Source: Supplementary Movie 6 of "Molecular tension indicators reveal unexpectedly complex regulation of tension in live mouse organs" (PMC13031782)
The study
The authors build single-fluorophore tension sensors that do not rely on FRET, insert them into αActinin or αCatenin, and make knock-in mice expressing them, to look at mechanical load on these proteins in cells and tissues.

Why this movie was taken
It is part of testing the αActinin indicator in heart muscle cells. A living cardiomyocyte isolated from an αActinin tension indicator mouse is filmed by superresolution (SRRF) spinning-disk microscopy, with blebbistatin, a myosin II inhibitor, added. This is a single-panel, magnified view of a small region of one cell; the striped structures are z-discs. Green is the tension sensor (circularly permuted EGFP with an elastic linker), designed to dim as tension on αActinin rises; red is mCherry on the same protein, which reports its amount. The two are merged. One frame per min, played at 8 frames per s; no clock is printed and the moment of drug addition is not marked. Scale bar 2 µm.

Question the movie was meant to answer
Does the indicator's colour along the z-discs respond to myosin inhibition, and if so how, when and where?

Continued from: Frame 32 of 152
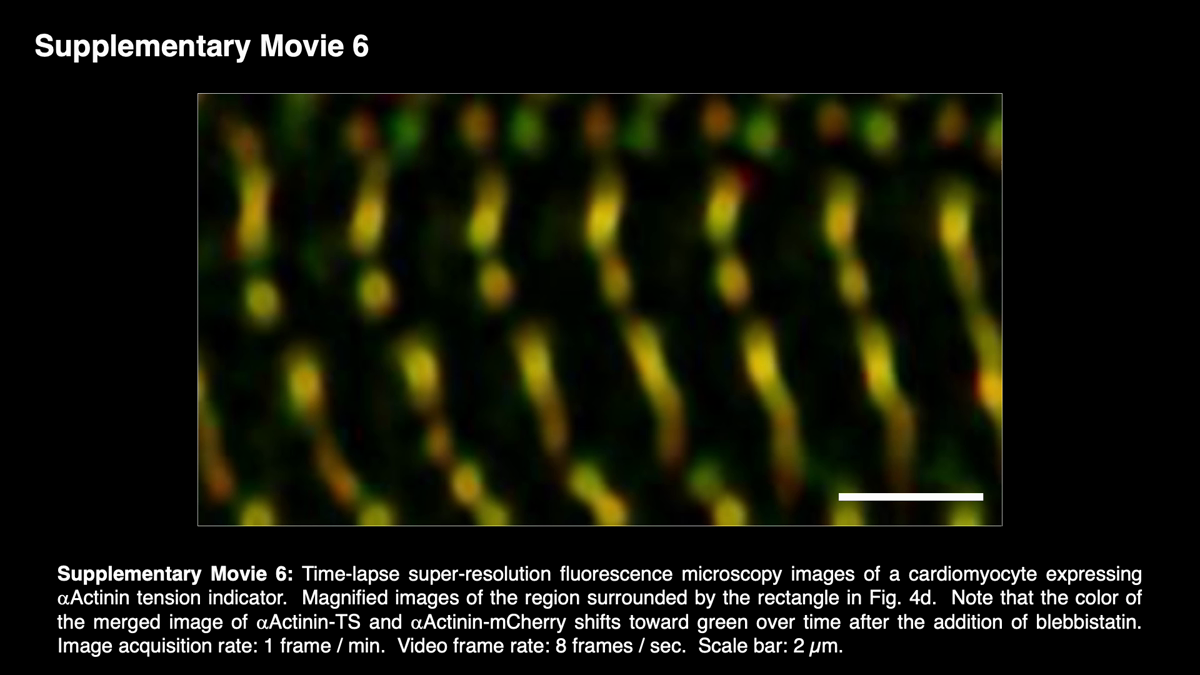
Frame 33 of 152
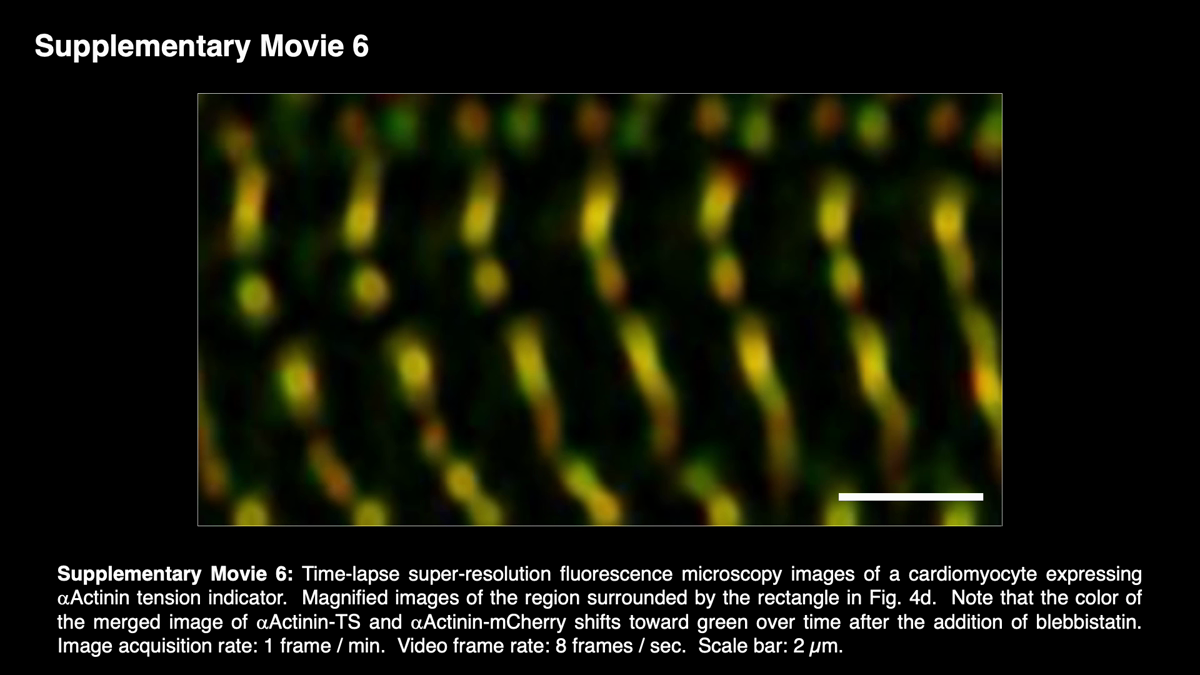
The myofibrils shift again as a block, by nearly 0.1 µm, and their sarcomeres keep their length. All seven z-discs move by almost the same amount, spacing stays near 1.6 µm, and the out-of-register puncta travel with them. A slight sideways component accompanies the slide along the myofibrils, which again favours drift of the whole cell or stage.

αActinin still shows no general unloading. Toward one end of the region, an upper z-disc segment and the bead below it gain sensor relative to mCherry, as does the tail of a neighbouring z-disc, but other beads stay mCherry-rich and one bright segment shifts slightly toward mCherry. Taken together the z-discs gain only one or two percent of sensor, so the balance still leans further toward mCherry than before frame 25. This could be the first patchy relief of load or partial recovery from the disturbance, but it is within the earlier bead-to-bead variation and needs to persist.

A fresh view arriving at frame 33 fits the four-frame rhythm.

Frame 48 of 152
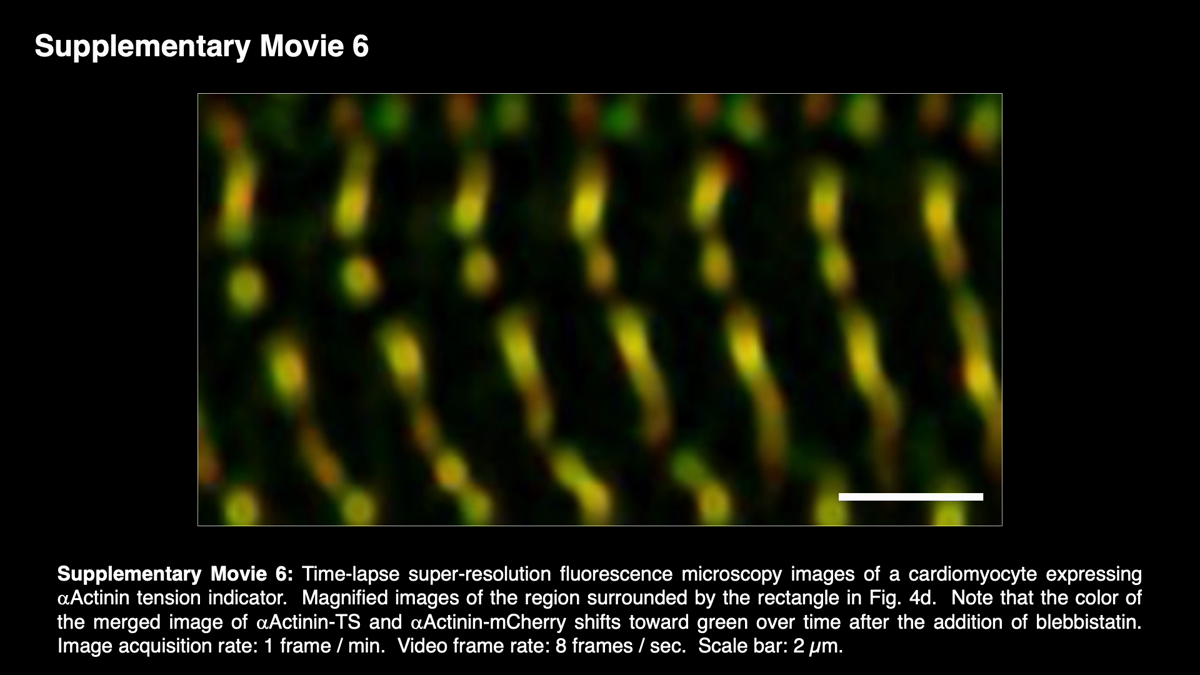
ΑActinin still shows no general unloading over what is probably about four more minutes of cell time, judging by the held-frame rhythm. The load report remains patchy and reversible: one bead just below an upper z-disc segment swings toward mCherry and comes back. The end z-disc segment that had seemed to gain sensor again carries an mCherry-rich spot, so that possible local relief has not clearly persisted. Some lower z-disc tails and small beads now look slightly less mCherry-rich, which could be the start of sensor brightening, but this is within the flicker and needs to build.

The sarcomeres keep their length. All seven z-discs move together, by about 0.13 µm both along and across the myofibrils, while spacing stays near 1.6 µm. The equal sideways component makes cell or stage drift the more likely cause. Any loss of myosin force has therefore not yet let this stretch measurably relengthen, although tension could fall at constant length.

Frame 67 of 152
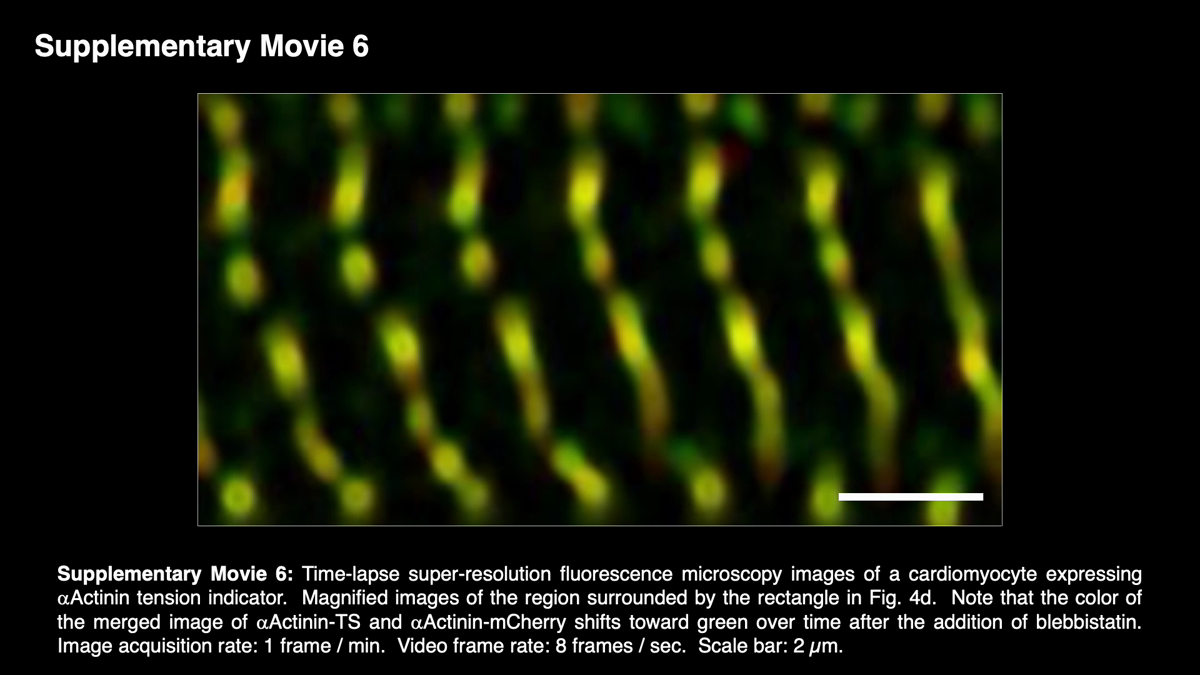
ΑActinin now shows its first broad shift toward the sensor, as expected if blebbistatin is lowering myosin's pull on the z-discs. A slight gain is present by frame 52. At frame 55 the balance steps up by about 10%, with segments and beads along most z-discs favouring the sensor together. It rises another 3% or so at frame 59, and this holds through frame 67. The faint sensor gain noted at frame 48 could have been a weak start or recovery from the disturbance at frame 25. The response is uneven: several lower tails and a few spots stay mCherry-rich, perhaps because load falls unequally among myofibrils.

The change is mainly sensor brightening, by about 15–20%, while mCherry rises by 5% or less. mCherry bleaching therefore cannot explain it. The whole cell steps up at the same moment, and the medium around it does not (Supplementary Movie 5). So abrupt and uniform a change also leaves a focus or excitation change possible. The gaps between z-discs, where myosin lies, brighten only faintly, which argues against blebbistatin's own fluorescence, although the reconstruction may suppress diffuse light.

Sarcomeres keep their roughly 1.6 µm spacing while the lattice drifts about 0.1 µm, mainly sideways. Active tension may thus be falling without measurable relengthening, perhaps because adhesion or internal elasticity holds their length, or because BDM, if present, had left little active force.

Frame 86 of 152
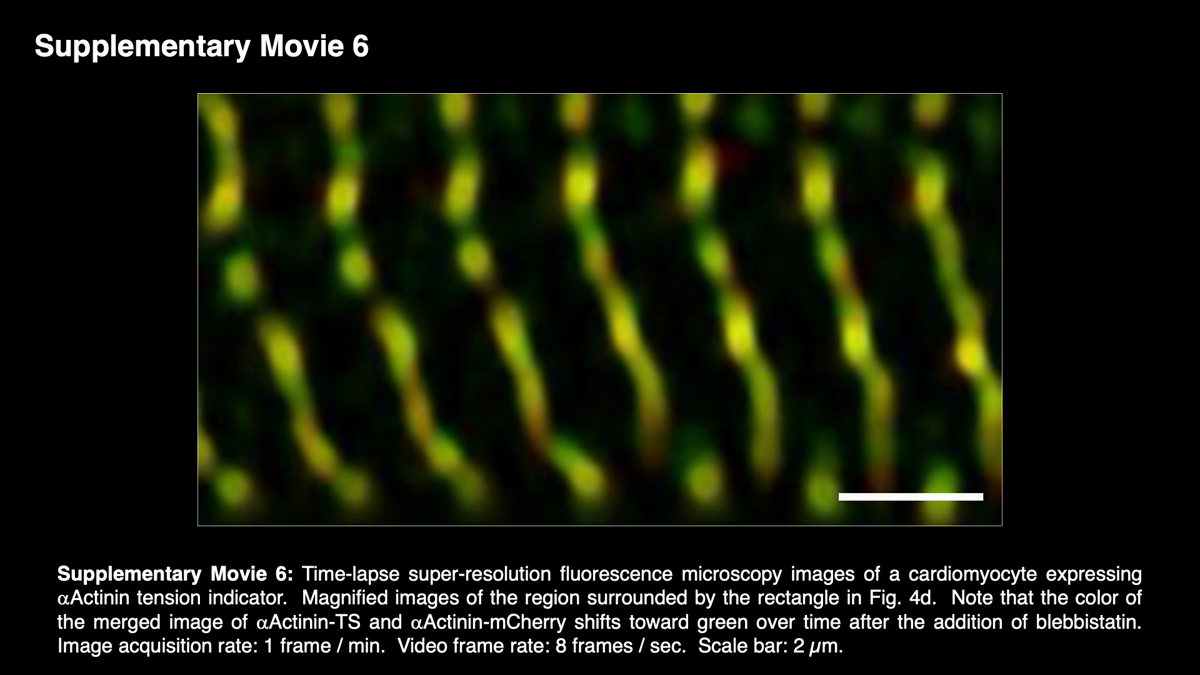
ΑActinin keeps the sensor-favouring balance that first appeared around frame 55, through about five more probable minutes, so the partial loss of load seems sustained. It hardly deepens, by only 2–3%: up to frame 83 segments flicker both ways, and the mCherry-rich spot in one end z-disc's upper segment fades and returns. By frame 86 that segment and several thin stretches and lower tails favour the sensor more, but another lower tail looks more mCherry-rich. This last step coincides with beads merging into smoother lines and some out-of-register puncta fading, so a focus change could explain it as well as relief spreading between myofibrils.

Sarcomere spacing remains about 1.6 µm, and the lattice is nearly still, moving by only about 0.05 µm. The disturbance and drift of the earlier minutes have largely settled, yet the balance has not gone back. The z-discs stay in register, consistent with blebbistatin removing active force while the actin–αActinin scaffold survives.

A nearly sensor-free mCherry spot persists beside one z-disc; it is possibly a lysosome, where mCherry outlasts EGFP, rather than highly loaded αActinin.

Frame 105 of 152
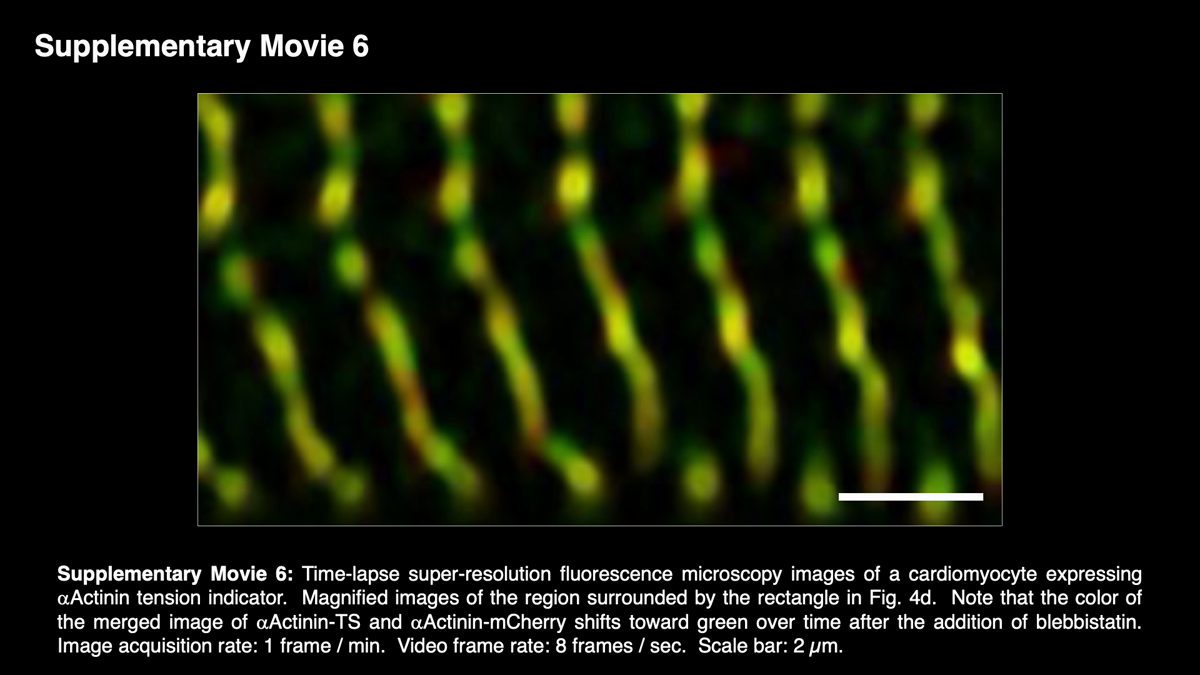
ΑActinin moves a little further toward the sensor over about five more probable minutes, by roughly 4% on average and across most z-discs. This need not be further unloading, because here the ratio rises mainly because mCherry dims by about 5%, while the sensor barely changes. mCherry should not respond to tension. Elsewhere in the cell (Supplementary Movie 5), mCherry spots that carry almost no sensor dim at the same time, most clearly around frame 97. Slight focus change or mCherry bleaching is therefore the more likely cause, and the sensor itself looks close to a plateau.

The thin stretches just below the upper beads of several central z-discs favour the sensor most from about frame 97, ease a little at 101 and partly recover in places by 105. Other places move the opposite way: mCherry-rich edges appear beside several upper beads, and one lower z-disc segment is again mCherry-rich. Such edges could arise from a small offset between channels, so they are weak evidence for reloading.

Sarcomeres stay in register at about 1.6 µm, with a slide of under 0.1 µm along the myofibrils. Sustained loss of myosin force would thus still have produced no measurable relengthening, perhaps because passive elements hold sarcomere length.

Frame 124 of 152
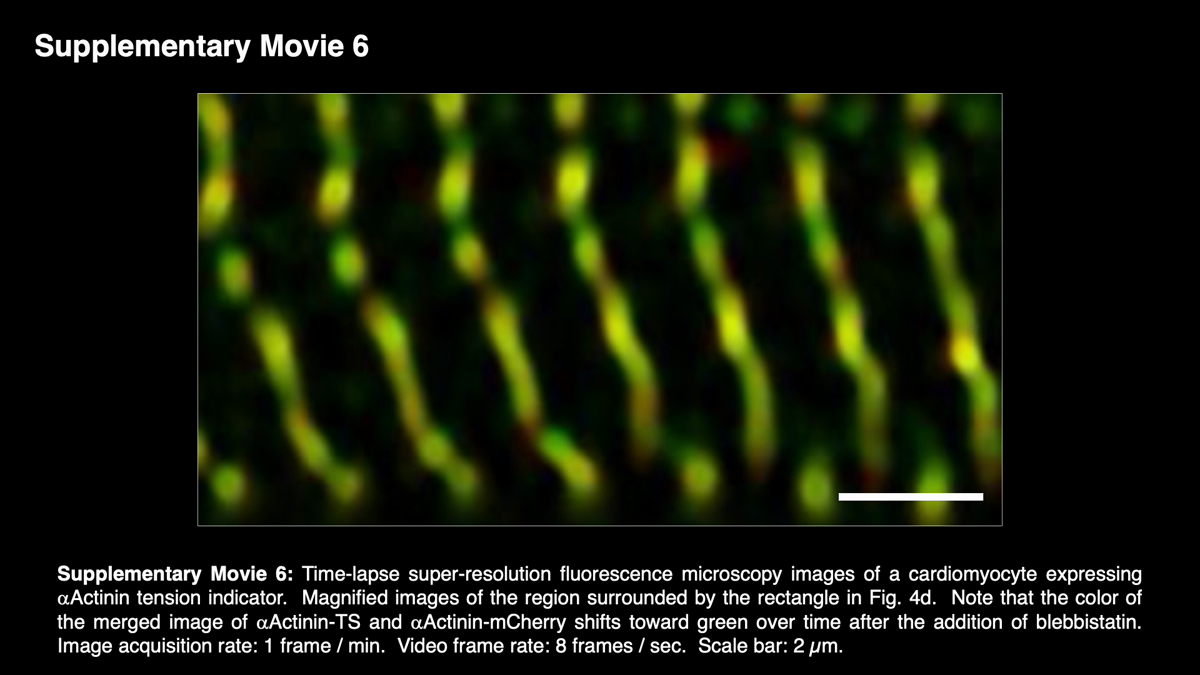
ΑActinin keeps its sensor-favouring balance for about five more probable minutes, with an average gain of only 2–3% and no clear further step, so the sensor response looks close to a plateau. Myosin inhibition may already have removed most of the active load it can, leaving passive load from titin and cell attachments, but the merged view cannot show how much remains.

Local shifts still go both ways. The mCherry-rich lower stretch of one z-disc has turned toward the sensor by frame 124, whereas the bright bead of the end z-disc gains an mCherry-rich spot. A mid-length stretch in its neighbour loses and regains mCherry, so such changes are flicker rather than ordered unloading and reloading.

From about frame 118, faint sensor-rich puncta reappear between the uppermost beads, probably as focus drifts slightly. The z-disc balance does not revert with them, which modestly weakens focus as the cause of the sustained shift. Sarcomeres stay in register near 1.6 µm, so there is still no measurable relengthening.

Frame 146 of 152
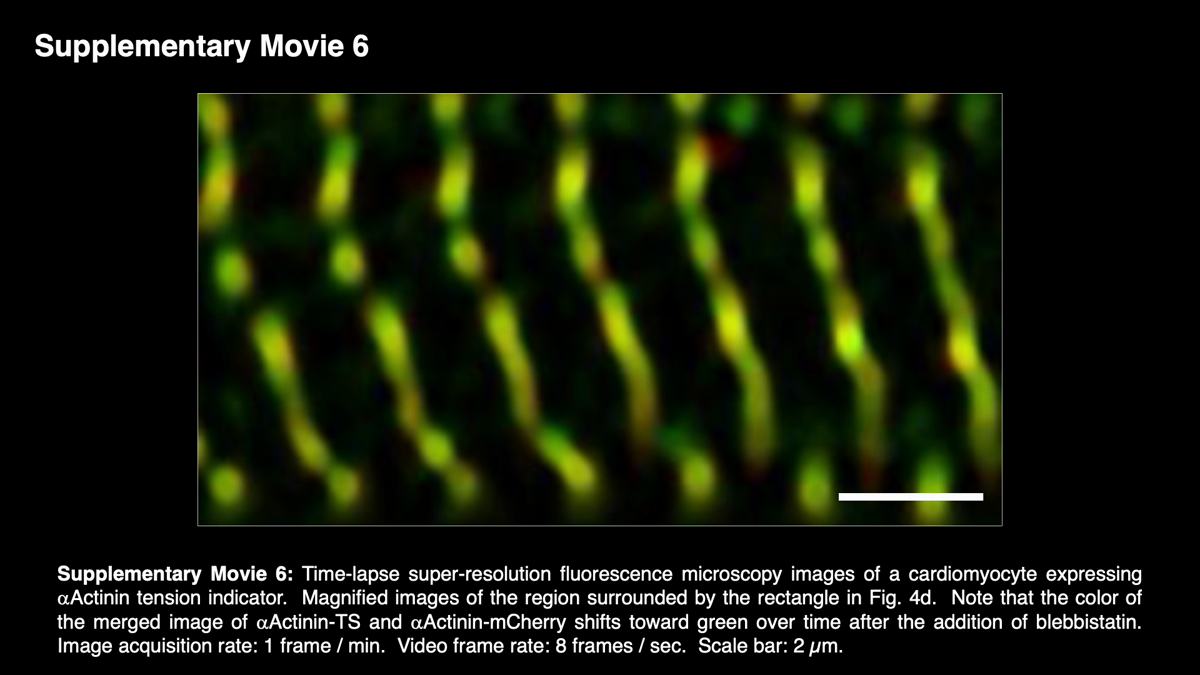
ΑActinin keeps the sensor-favouring balance that began around frame 55, and over these last fresh samples the z-discs show no further net shift, as expected if blebbistatin leaves myosin weakly bound and no more active load remains to be lost. Through frame 135, a bead in one z-disc turns strongly toward the sensor, and the mCherry-rich spot low on another fades. Elsewhere, an upper bead of a lower segment gains mCherry, and the end z-disc's bright bead keeps its mCherry-rich edge. These opposite shifts do not show load falling further.

Sarcomeres remain in register near 1.6 µm, within about 1% of the opening view, so unloading is still not accompanied by measurable relengthening; the scaffold survives, with passive elements probably setting its length.

From frame 135 to 146 the beads look identical, so the last acquisition is probably being held, as the first was. The interval therefore adds only about three fresh minutes. The same group reports that exchanging medium with BDM alone leaves the ratio unchanged in such cells (PMC13652716). This movie includes no such control and no washout, so neither reversibility nor a residual bleaching or focus contribution can be judged here.

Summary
In this cardiomyocyte, αActinin cross-links actin filaments at the z-discs, where myosin's active pull and titin's passive load meet. Blebbistatin should relieve the active part, brightening the sensor relative to mCherry. Frames 1–16 hold one acquisition, later views last about four frames each, and the last is held from frame 135, so the movie contains about 33 views and probably some 32 minutes.

The views at frames 17 and 21 match the opening balance within a few percent. At frame 25 (about 3 min) the lattice shifts and probably changes focus, and the balance falls 6–8% toward mCherry along most z-discs. It recovers slowly to frame 52. At frame 55 (about 11 min) the sensor brightens abruptly; with a further rise at frame 59 the balance gains about 13%. It then creeps up about 8% more by frame 135, ending roughly 20% above the opening view. Part of this late creep comes from mCherry dimming.

The lattice drifts early and then settles. It stays in register near 1.6 µm, within about 1%. αActinin is thus probably partly unloaded while the scaffold and sarcomere length persist.

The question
Partly answered. The balance along the z-discs does shift toward the sensor, the direction expected for falling tension on αActinin. The main shift falls between frames 52 and 59, in about two minutes, and is retained to the end. It appears along most z-discs, unevenly, with some mCherry-rich edges and tails remaining, and it runs through the whole cell at the same moment (Supplementary Movie 5). The sensor brightens by 15–20% while mCherry rises by 5% or less and the cell-free background does not brighten, so the step is not mCherry bleaching. It looks larger against frame 29 than against frame 1, so its size depends on the baseline chosen.

The movie does not show that myosin inhibition caused it: drug addition is unmarked, there is no vehicle control or washout, and these are reconstructed display intensities, not raw channels. The authors' protocol reports that exchange with BDM-containing medium alone leaves the ratio unchanged (PMC13652716). If the disturbance at frame 25 was drug delivery, the main response came about eight minutes later; that timing is a guess.

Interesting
1. αActinin's balance drops toward mCherry across the cell at frame 25, before the sensor shift. This could mean a brief rise in load, but medium exchange with a focus change is more likely, since the lattice moves and other material appears in the same view. The drop is fairly certain, its cause is not. Test with vehicle exchange, a tension-insensitive control sensor and z-stacks.

2. The sensor shifts without measurable sarcomere lengthening. Active force may fall while titin, microtubules or adhesions hold length. Or there was little resting active force to lose: the authors' protocol keeps such cells in BDM, so blebbistatin would add relaxation to an already inhibited state (PMC13652716). The constant spacing is fairly certain; the explanation is not. Test by measuring force and length together, without BDM, with calcium imaging and another myosin inhibitor such as mavacamten.

3. The main shift is a step rather than a smooth rise, and it is nearly synchronous through the cell. Drug reaching a threshold on myosin could do this, but so could a change of excitation or focus in the sensor channel. Low confidence in either. Test with repeated cells, a reference fluorophore in the sensor channel and timed drug delivery.

4. Out-of-register puncta, nearly half a sarcomere from the uppermost beads, are prominent and sensor-rich from frame 25, before the general shift. They could be less-loaded αActinin in a neighbouring myofibril or near the membrane, or a focus difference between channels. Low to moderate confidence. Test with 3D imaging, vinculin or titin co-labelling and the control sensor.

